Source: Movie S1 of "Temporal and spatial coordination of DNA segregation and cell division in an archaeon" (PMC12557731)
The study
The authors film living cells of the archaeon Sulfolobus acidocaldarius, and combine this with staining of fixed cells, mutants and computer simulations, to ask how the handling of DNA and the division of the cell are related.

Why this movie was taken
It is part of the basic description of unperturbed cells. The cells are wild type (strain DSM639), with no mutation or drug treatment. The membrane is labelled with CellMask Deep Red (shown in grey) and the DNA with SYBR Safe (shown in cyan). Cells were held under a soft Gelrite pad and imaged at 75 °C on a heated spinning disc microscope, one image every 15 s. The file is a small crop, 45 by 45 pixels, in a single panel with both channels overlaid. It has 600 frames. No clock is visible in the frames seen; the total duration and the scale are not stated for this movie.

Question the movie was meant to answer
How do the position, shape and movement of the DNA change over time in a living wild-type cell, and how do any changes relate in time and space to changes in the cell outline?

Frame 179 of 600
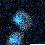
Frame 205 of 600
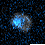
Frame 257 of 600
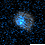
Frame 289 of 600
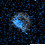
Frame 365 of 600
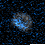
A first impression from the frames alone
After division the chromosome does not resume roaming: it stays on one side for the rest of the movie while still changing shape there. Seen: before division the DNA mass filled, left and re-entered different parts of the cell within a few frames. In the daughter it gathers, loosens and stretches along the straight face (206, 289, 325, 428, 513, 599), but the far side never becomes DNA-rich. Inference: the chromosome is flexible but confined, by loose membrane association, by chromatin folding that outlasts division, or by cell shape. Confinement beside new envelope could mark a G1 or early-S organisation different from G2. The file may contain repeated frames, so absolute durations are uncertain, but the contrast in behaviour is not.

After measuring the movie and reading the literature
Newborn cell's DNA stays against one wall
In all three daughter cells that could be followed after two archaeal divisions, the DNA stayed on one side of the cell and only shifted slowly, which fits the parked-near-the-membrane state the authors already describe for most of the cell cycle.

What came out against the finding comes first. The reader contrasted a mother whose DNA roams the whole cell with a daughter whose DNA does not. In this movie the mother's DNA also favours one side: her far half is brighter in only 1 of 60 and 1 of 55 frames. Scaled to cell size, the daughter's DNA moves between frames no less than that of the early mother (18-34 against 25), and only less than in the mother's brief mobile phase (81); at 30 frames even that difference overlaps.

The daughter half of the finding stands. Over about 105 minutes her far side is DNA-richer in 0 of 411 frames. The DNA is not rigid: it stretches along the straight face in most blocks between frames 285 and 485, then shifts back towards the blunt end, though some of that late shift may be the cell turning. No frames are repeated, and a channel shift is too small to explain the offset.

In the other wild-type division movie, 2 of 2 daughters do the same. That makes 3 of 3 daughters from 2 divisions. There the measure has a clear positive control: the mother's mobile phase puts DNA on the far side in 15 of 40 frames. But that mother, before her mobile phase, is quiet and one-sided as well (0 of 36). One-sidedness is therefore not a mark of newborn cells. The mutant movies did not serve as a control.

The paper already explains this. It states that DNA stays near the membrane for most of the cell cycle, leaves for about 18 minutes before segregation, and returns during cytokinesis. Its model draws the newborn with DNA at the edge, and fixed G1 cells show the same. An earlier dye paper describes a crescent on one side in interphase. Figs. 1-4 and SI Figs. S1, S2 and S6 were viewed; none plots a daughter over the next 100 minutes.

Position and slow drift are seen; a membrane tether and cell-cycle stage are inferred. Imaging stress may contribute, since the daughter grew only about 3%. A special G1 arrangement is not supported.

One lead remains. In 4 of 4 nucleoids DNA lay on the flank, 66-113 degrees from the sister, rather than at the far pole that the paper gives for most cells. Two divisions in one plane, with no division-site mark, cannot decide this. Overall: real in the daughters, ordinary, and already reported.

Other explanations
Not mutually exclusive.
1. Imaging or dye stress, growth arrest: 0.2 as a contributor. For: area +3% in about 100 min and DNA signal falling. Against: similar edge DNA in fixed cells; dye paper reports no significant phototoxicity over 2-3 h with CellMask and lists SYBR Safe as compatible with long imaging. No unlit control exists here.
2. Cell shape traps DNA: 0.15. For: DNA lies along the straight face. Against: 2 of 2 rounder S2 daughters are also one-sided.
3. Compaction outlasting division: 0.15. For: smaller DNA-rich fraction. Against: DNA elongates and stays put.
4. Channel shift, focus, bleaching, repeats: below 0.03. S2 daughters point in different directions. Focus in a single plane cannot be fully excluded.
5. Holding by the new division-site envelope: 0.07; see novel case.

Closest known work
Nearest: PMC12557731 (source, opened): the same state stated; left over here is only a long single-daughter track. PMC10508906 (opened): live SYBR Safe imaging, interphase genome 'crescent shaped, lying close to the membrane on one side of the cell'; no daughter tracking in the passages read. PMC12284271 (opened): S. solfataricus, chromosome a crescent beneath the membrane in many wild-type cells, more diffuse without segB, SegB biased to the periphery; possible tethers. PMC7372223 (opened): first live divisions; nothing on later daughters in passages read. PMC13584746 (review, opened): repeats the sequence. PMC12858884 (Samson et al. 2025) could not be opened.

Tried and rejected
Repeated frames: none. First watershed split of S2 daughters failed (areas 20-80 px), replaced by a two-disc split. Earlier image-axis far-side test used 3-frame means; replaced by single frames on each cell's own axis. Pixel-unit MSD (2.0 v 0.3-0.4 px2) overstated the contrast because the daughter is smaller; scaled values are reported. Pattern correlation fell to 0.54 at 8 blocks in S1 261-310, where the cell itself moved (centre sd 1.2 px); I did not re-run it registered. In the mutant movies the correlation did not show mobility. A rise in daughter DNA signal from 10.1k to about 13-14k could be replication or focus; not pursued. S2 DNA brightness drops between frames 253 and 271, so intensities were not compared across it.

